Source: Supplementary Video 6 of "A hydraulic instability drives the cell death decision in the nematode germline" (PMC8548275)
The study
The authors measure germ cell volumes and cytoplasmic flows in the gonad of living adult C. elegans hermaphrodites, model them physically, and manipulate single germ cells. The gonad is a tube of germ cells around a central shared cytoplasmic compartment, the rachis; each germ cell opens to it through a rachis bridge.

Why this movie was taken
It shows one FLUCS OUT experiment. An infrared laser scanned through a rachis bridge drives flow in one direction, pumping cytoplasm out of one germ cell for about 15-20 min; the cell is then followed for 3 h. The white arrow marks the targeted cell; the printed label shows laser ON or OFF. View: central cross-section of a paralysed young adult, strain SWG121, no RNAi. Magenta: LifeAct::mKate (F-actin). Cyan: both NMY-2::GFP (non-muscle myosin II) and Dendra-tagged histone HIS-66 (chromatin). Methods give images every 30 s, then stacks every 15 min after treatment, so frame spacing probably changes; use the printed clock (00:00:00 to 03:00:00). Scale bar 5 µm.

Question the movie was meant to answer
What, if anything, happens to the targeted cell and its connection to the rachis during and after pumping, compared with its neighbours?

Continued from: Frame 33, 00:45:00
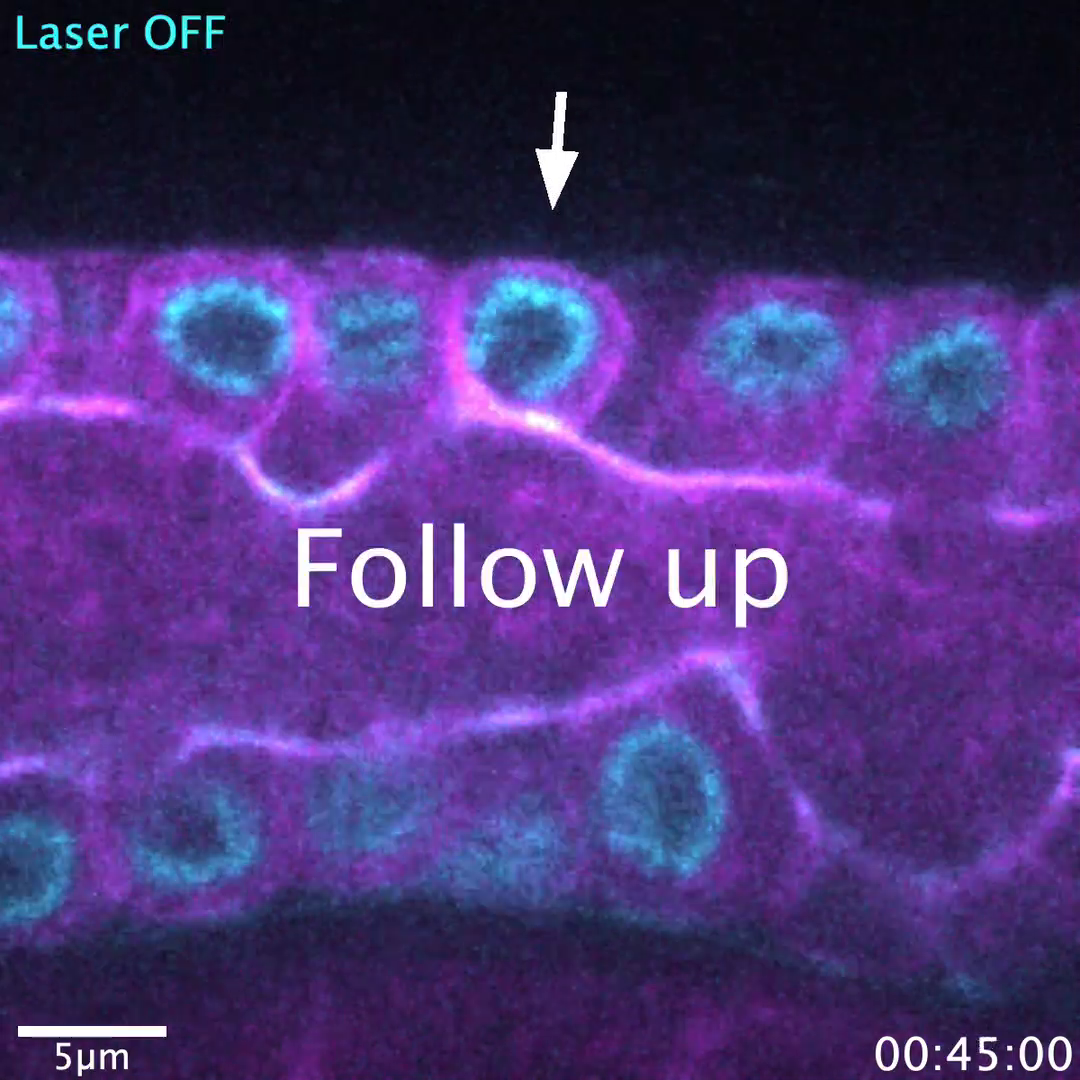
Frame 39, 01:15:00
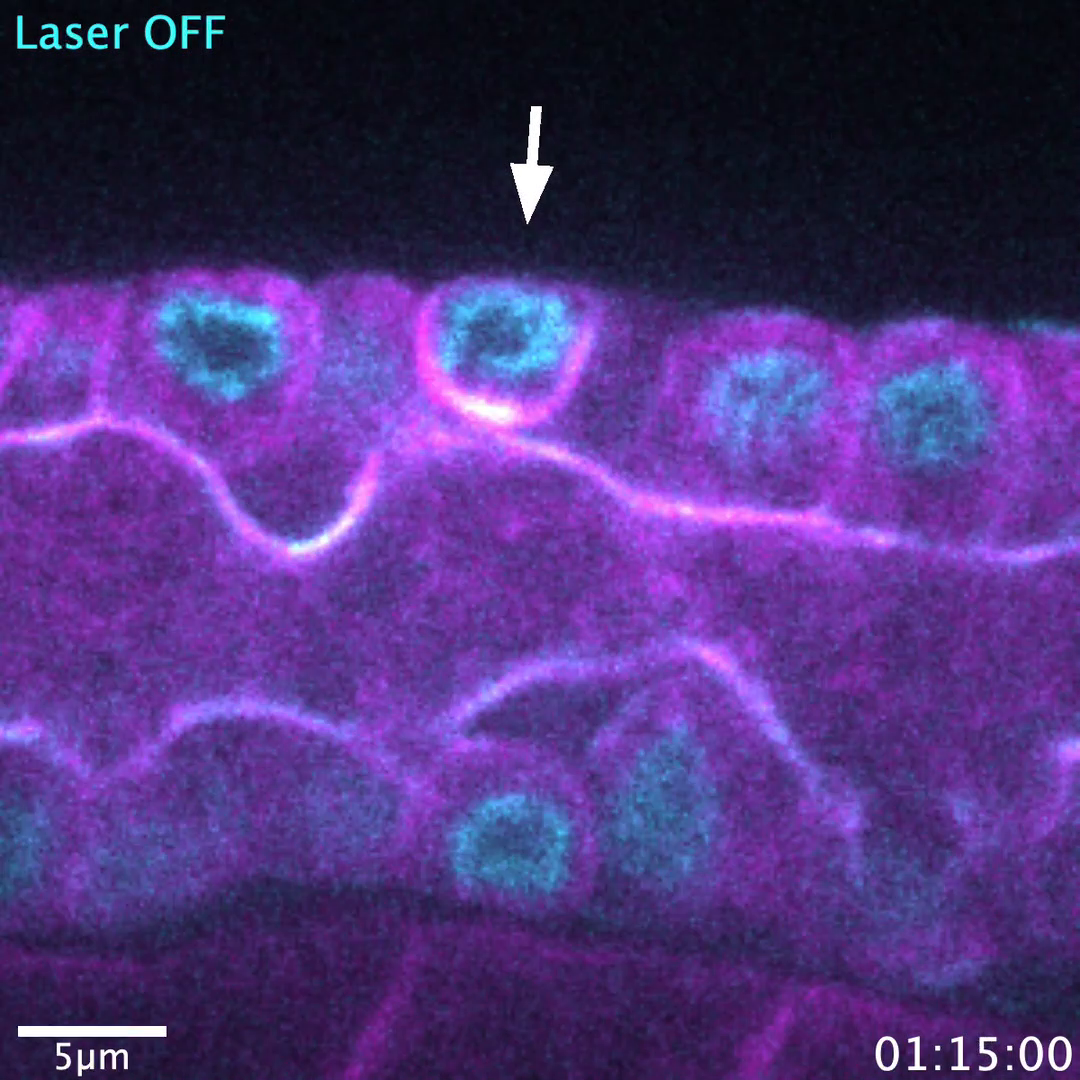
The targeted cell now appears to be separating from the rachis rather than merely closing its bridge. At 45 min its NMY-2-rich focus was part of the rachis lining. By 1 h the cell's rounded base is becoming distinct, and at 1 h 15 min LifeAct outlines a cup around the cell, with the focus at its base and a separate lining passing beneath, about 1 µm away on its right side. The NMY-2 patch grows from about 0.6 to 1.0 µm², so myosin is gathering as the base rounds. Probably, this contraction drew the bridge shut until the two surfaces began to come apart, leaving the actomyosin on the cell's side.

The cell has not refilled: its width is similar, its height falls from about 5.6 to 4.8 µm, nearly all by 1 h, and its cross-section drops to about 21 µm². The HIS-66 shell looks flatter and more irregular. Plane change or early nuclear deterioration could explain the nuclear change.

On the right, a thin partition is visible from 1 h between the targeted cell and the right-hand nucleated cell. It bounds a nucleus-free compartment that may be a neighbour extending into the vacated space. The left-hand neighbour bulges deeper into the rachis, without comparable rounding. The far-right bridge no longer shows, and an opposite-row cell also lies beneath a separate lining, so sectioning could contribute and a thin off-plane connection remains possible.

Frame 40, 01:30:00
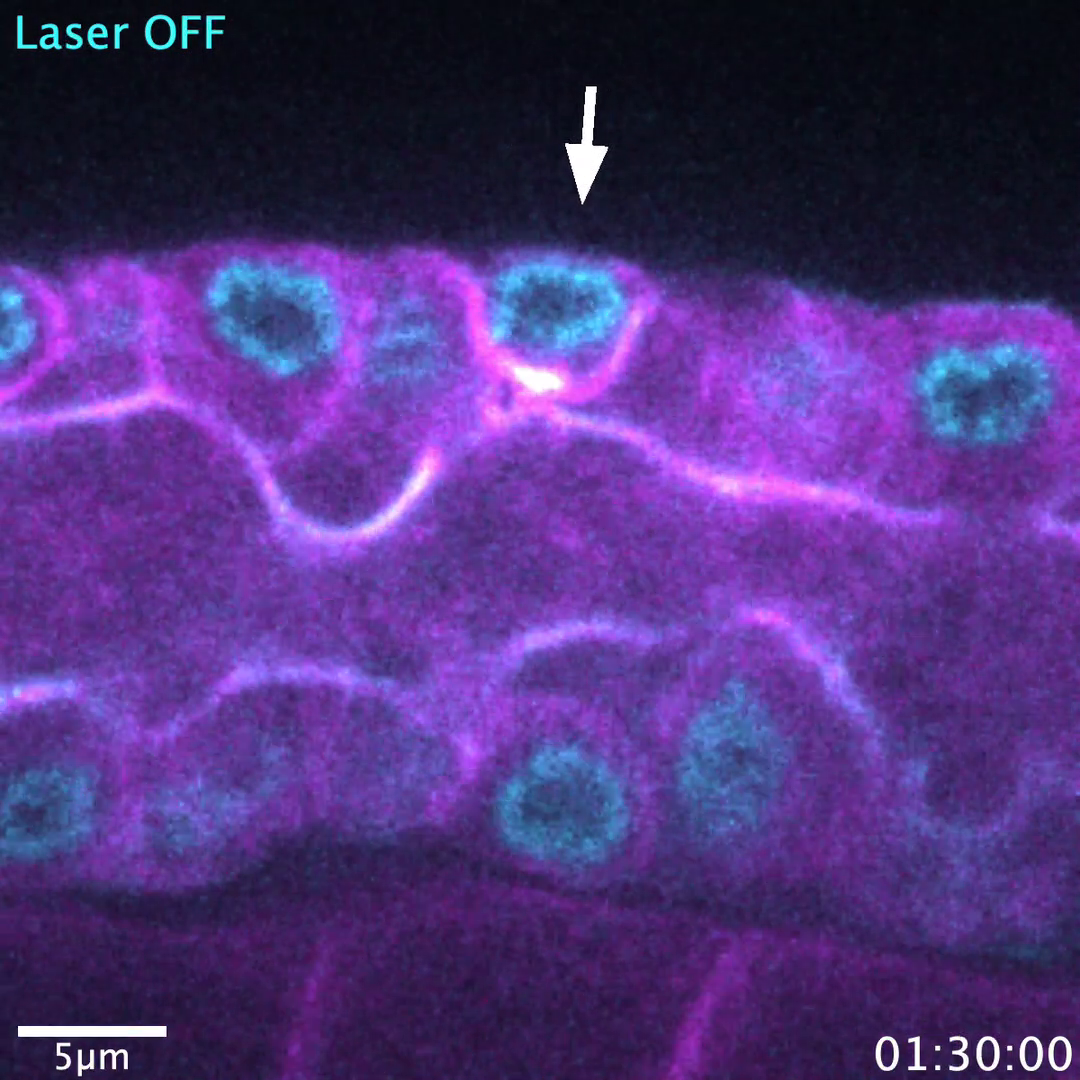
The targeted cell stays drained and nearly detached, and the actomyosin at its constricted base is compacting. The NMY-2-rich focus keeps its area but becomes shorter and thicker, from about 2.1 to 1.8 µm long, while the left wall has lost its outward curve and now slants in toward it, so the cell tapers. This fits contraction around a closed bridge, perhaps helped by the left-hand neighbour pushing in. The cell's height, about 4.8 µm, and its width are essentially unchanged, so the change is in the shape of the base rather than in volume.

A small dark pocket now separates the left side of the focus from the rachis lining, but the two still touch just to its right. Separation is therefore less certain than I implied at 1 h 15 min: that contact could be a remaining tether or simply two pressed membranes.

The HIS-66 shell is smooth again around a dark centre, so the earlier irregularity was probably sectioning, not nuclear deterioration. The far-right bridge reappears, about 3 µm wide, showing that other cells keep their openings.

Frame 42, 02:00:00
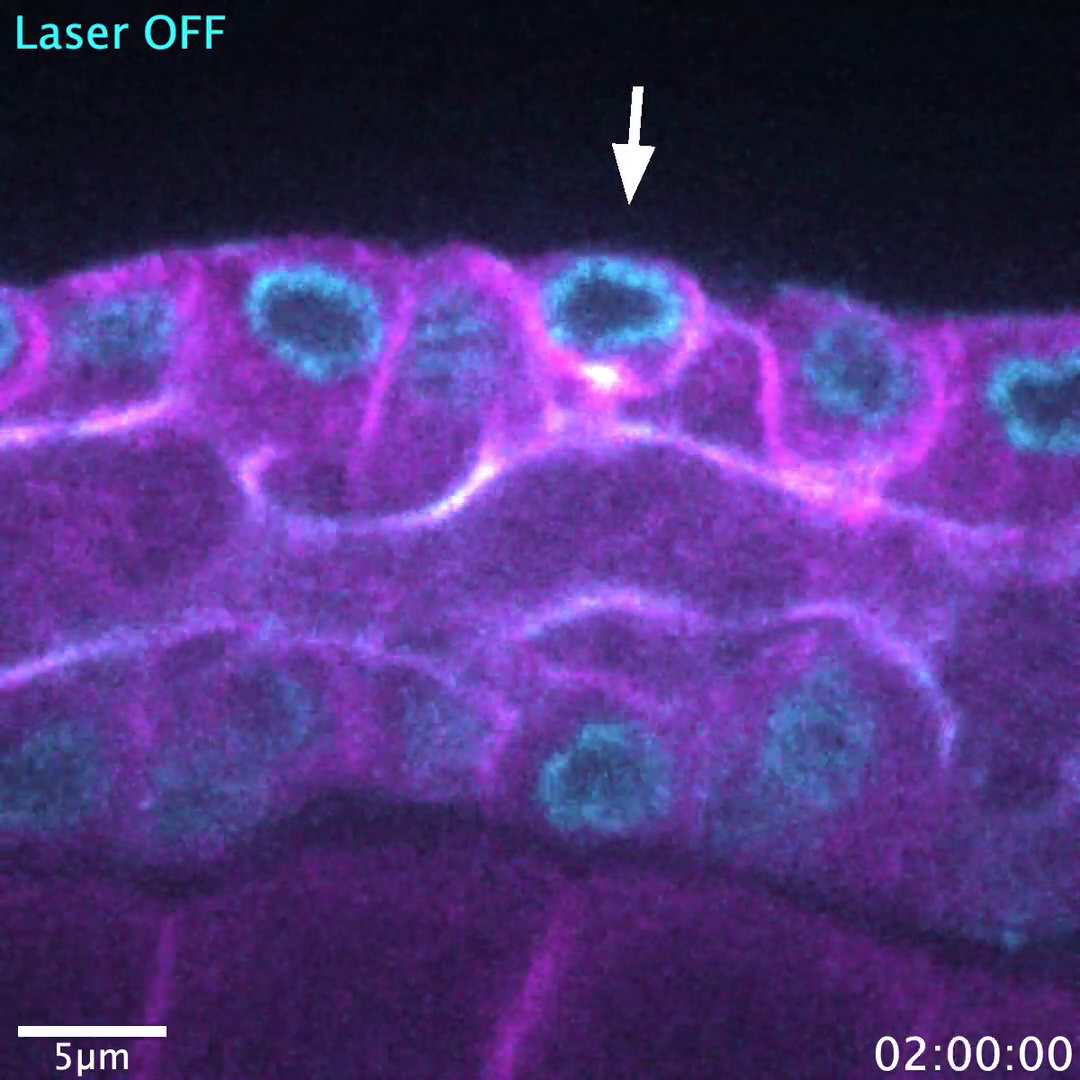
The targeted cell is pulling farther from the rachis, and the contact that was ambiguous at 1 h 30 min now looks more like a thin remaining tether. Between the NMY-2-rich focus at the cell's base and the rachis lining, the spacing grows from about 1 to nearly 2 µm, with a short, dimmer F-actin stalk between them. The NMY-2 patch shrinks from about 1.0 to 0.7 µm² and stays compact, so myosin is no longer accumulating.

The cell has not refilled: it remains about 5.5 µm wide, with a cross-section near 20 µm², and its intact HIS-66 shell nearly fills it. The nucleus-free compartment on its right becomes much more sharply outlined by F-actin, from 1 h 45 min, and reaches partly beneath its base. Probably a neighbour occupies the vacated space, although the right-hand nucleus also sharpens by 2 h, so a plane shift contributes.

That right-hand cell also has an actin-rich, closed base here, but it keeps more cytoplasm and stays against the lining, and its base lacks an NMY-2 focus like the target's. Farther left, a nucleated neighbour now shows an open gap to the rachis, so bridge loss is not general.

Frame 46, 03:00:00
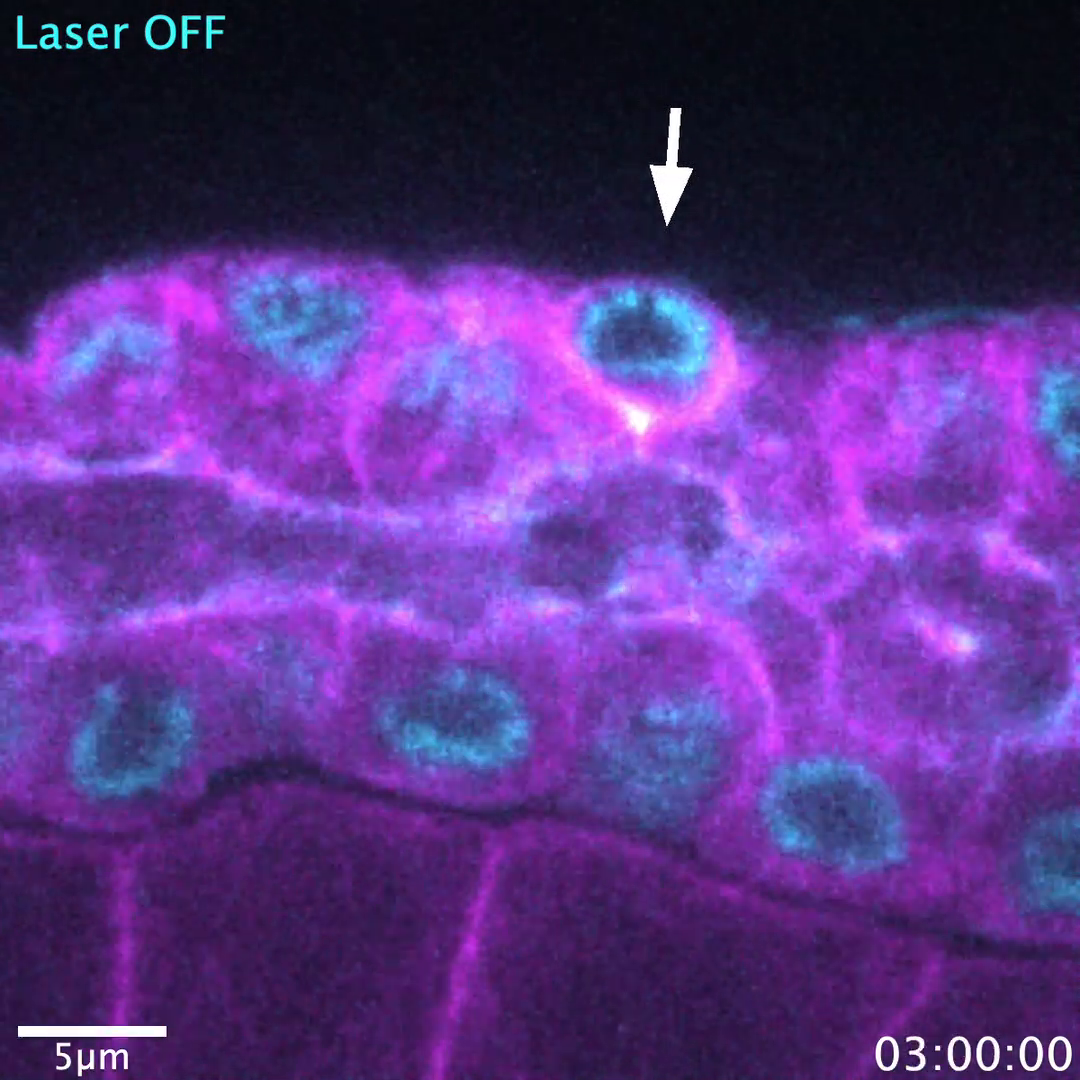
The targeted cell ends the movie still drained and rounded, having failed to refill long after pumping stopped. LifeAct encloses a cell about 5.5 µm wide, with a cross-section near 19 µm² and little inside but its intact HIS-66 shell, and its base tapers to a point rich in F-actin and NMY-2. Probably the former bridge has constricted into this closed base, keeping the cell from regaining cytoplasm. The earlier widening has reversed: base and rachis lining now lie only about 1 µm apart, as the tapered tip reaches back toward the lining. The F-actin stalk is lost in diffuse signal, but a faint NMY-2-positive thread still runs from the tip to the lining at 3 h. The cell is therefore probably still tethered by a remnant of its bridge; whether any channel remains open through it cannot be seen.

The surrounding tissue also changes, first below and right of the cell. From 2 h 30 min a hazy band crosses the rachis there; by 3 h dark pockets and broken lining interrupt it. This could be off-centre sectioning, rachis folding or declining tissue after prolonged imaging. The right-hand cell's rounded base also lifts off its lining, so late separation is not unique to the target; its early, pronounced shrinkage and lasting NMY-2 focus remain the stronger evidence.

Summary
Pachytene germ cells share cytoplasm with the rachis through actomyosin-lined bridges, so a cell's volume depends on its pressure, cortical tension and bridge flow. At 0 min the targeted cell was full, about 36 µm² in cross-section, with a gap of about 2 µm in its LifeAct-labelled lining that was probably its bridge. It shrank first, by about 14% between 1 and 4 min. NMY-2 then rose sharply at the bridge margin (4.5-6 min), F-actin spanned the gap (5-7 min), and by 10-13 min the cell was down by about 30%, with a nearly unchanged nucleus. At 45 min, after pumping had ended, it had not refilled. By 1 h to 1 h 30 min it had rounded and tapered around an enlarged NMY-2 focus, with a separate lining beneath. It withdrew nearly 2 µm by 2 h, and at 3 h it was still drained, joined to the lining by a faint NMY-2 thread. Probably, emptying let actomyosin constrict the bridge, which then stayed shut. In a model from other work, Laplace's law makes contractility more effective in smaller cells, so they keep shrinking until the bridge closes (PMC11376560). This movie fits that, but shows neither pressure nor flow.

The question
The movie largely answers this. The targeted cell shrank during pumping, its visible bridge closed (0 versus 7 and 13 min), and it stayed small and almost separated from the rachis (1 h 30 min and 3 h). Neither immediate neighbour showed such early shrinkage or gained such an NMY-2 focus; the left-hand one bulged into the rachis, and a bridge farther right was still open at 1 h 30 min. The study's control movie (FLUCS CTRL, Supplementary Video 5) argues against heating or damage alone: its targeted cell formed no comparable NMY-2 focus, showed its gap again after the laser stopped, and grew from about 6 to 7.5 µm tall by 3 h 10 min. That gap also faded at times, so a lost gap in one plane is weak evidence alone. Limits remain: one cell of each kind, a laser dose that cannot be compared from the movies, focal drift, no images from 13:30 to 45 min, and a right-hand cell that also lifted late.

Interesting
1. The focus at the closing bridge is myosin-rich: NMY-2 rises after the first shrinkage and persists to 3 h, like a cytokinetic remnant. In Supplementary Video 2, spontaneously closing bridges likewise condense an NMY-2 ring into a spot over about 15-20 min. Pumping may thus trigger the cell's own closure programme. Moderate confidence; image NMY-2 without labelled chromatin, mark the bridge with anillin, and inhibit myosin before and after closure.

2. The nucleus stays intact for hours despite cytoplasmic loss. In physiological apoptosis, germ cells first expel cytoplasm through an open bridge, then close, and only later compact the nucleus (PMC6053125); bridges are fully constricted about 30-45 min before a corpse appears (PMC11376560). Here no condensed chromatin appears nearly 3 h after apparent closure. The cell may be on that path but slow, uncommitted, or not fully closed, as the thread would allow. Low to moderate confidence; follow it longer with CED-1::GFP and repeat in *ced-3* mutants.

3. The rachis narrows, from roughly 10 µm between linings at the start to about 3-5 µm, left of the target, at 3 h. The control's rachis also narrows, from about 10-12 to 5-6 µm, and a hazy band crosses it late, so these changes probably reflect prolonged imaging, paralysis or drift more than pumping of one cell. Moderate confidence; measure rachis volume in full stacks, with unlasered animals imaged for as long.

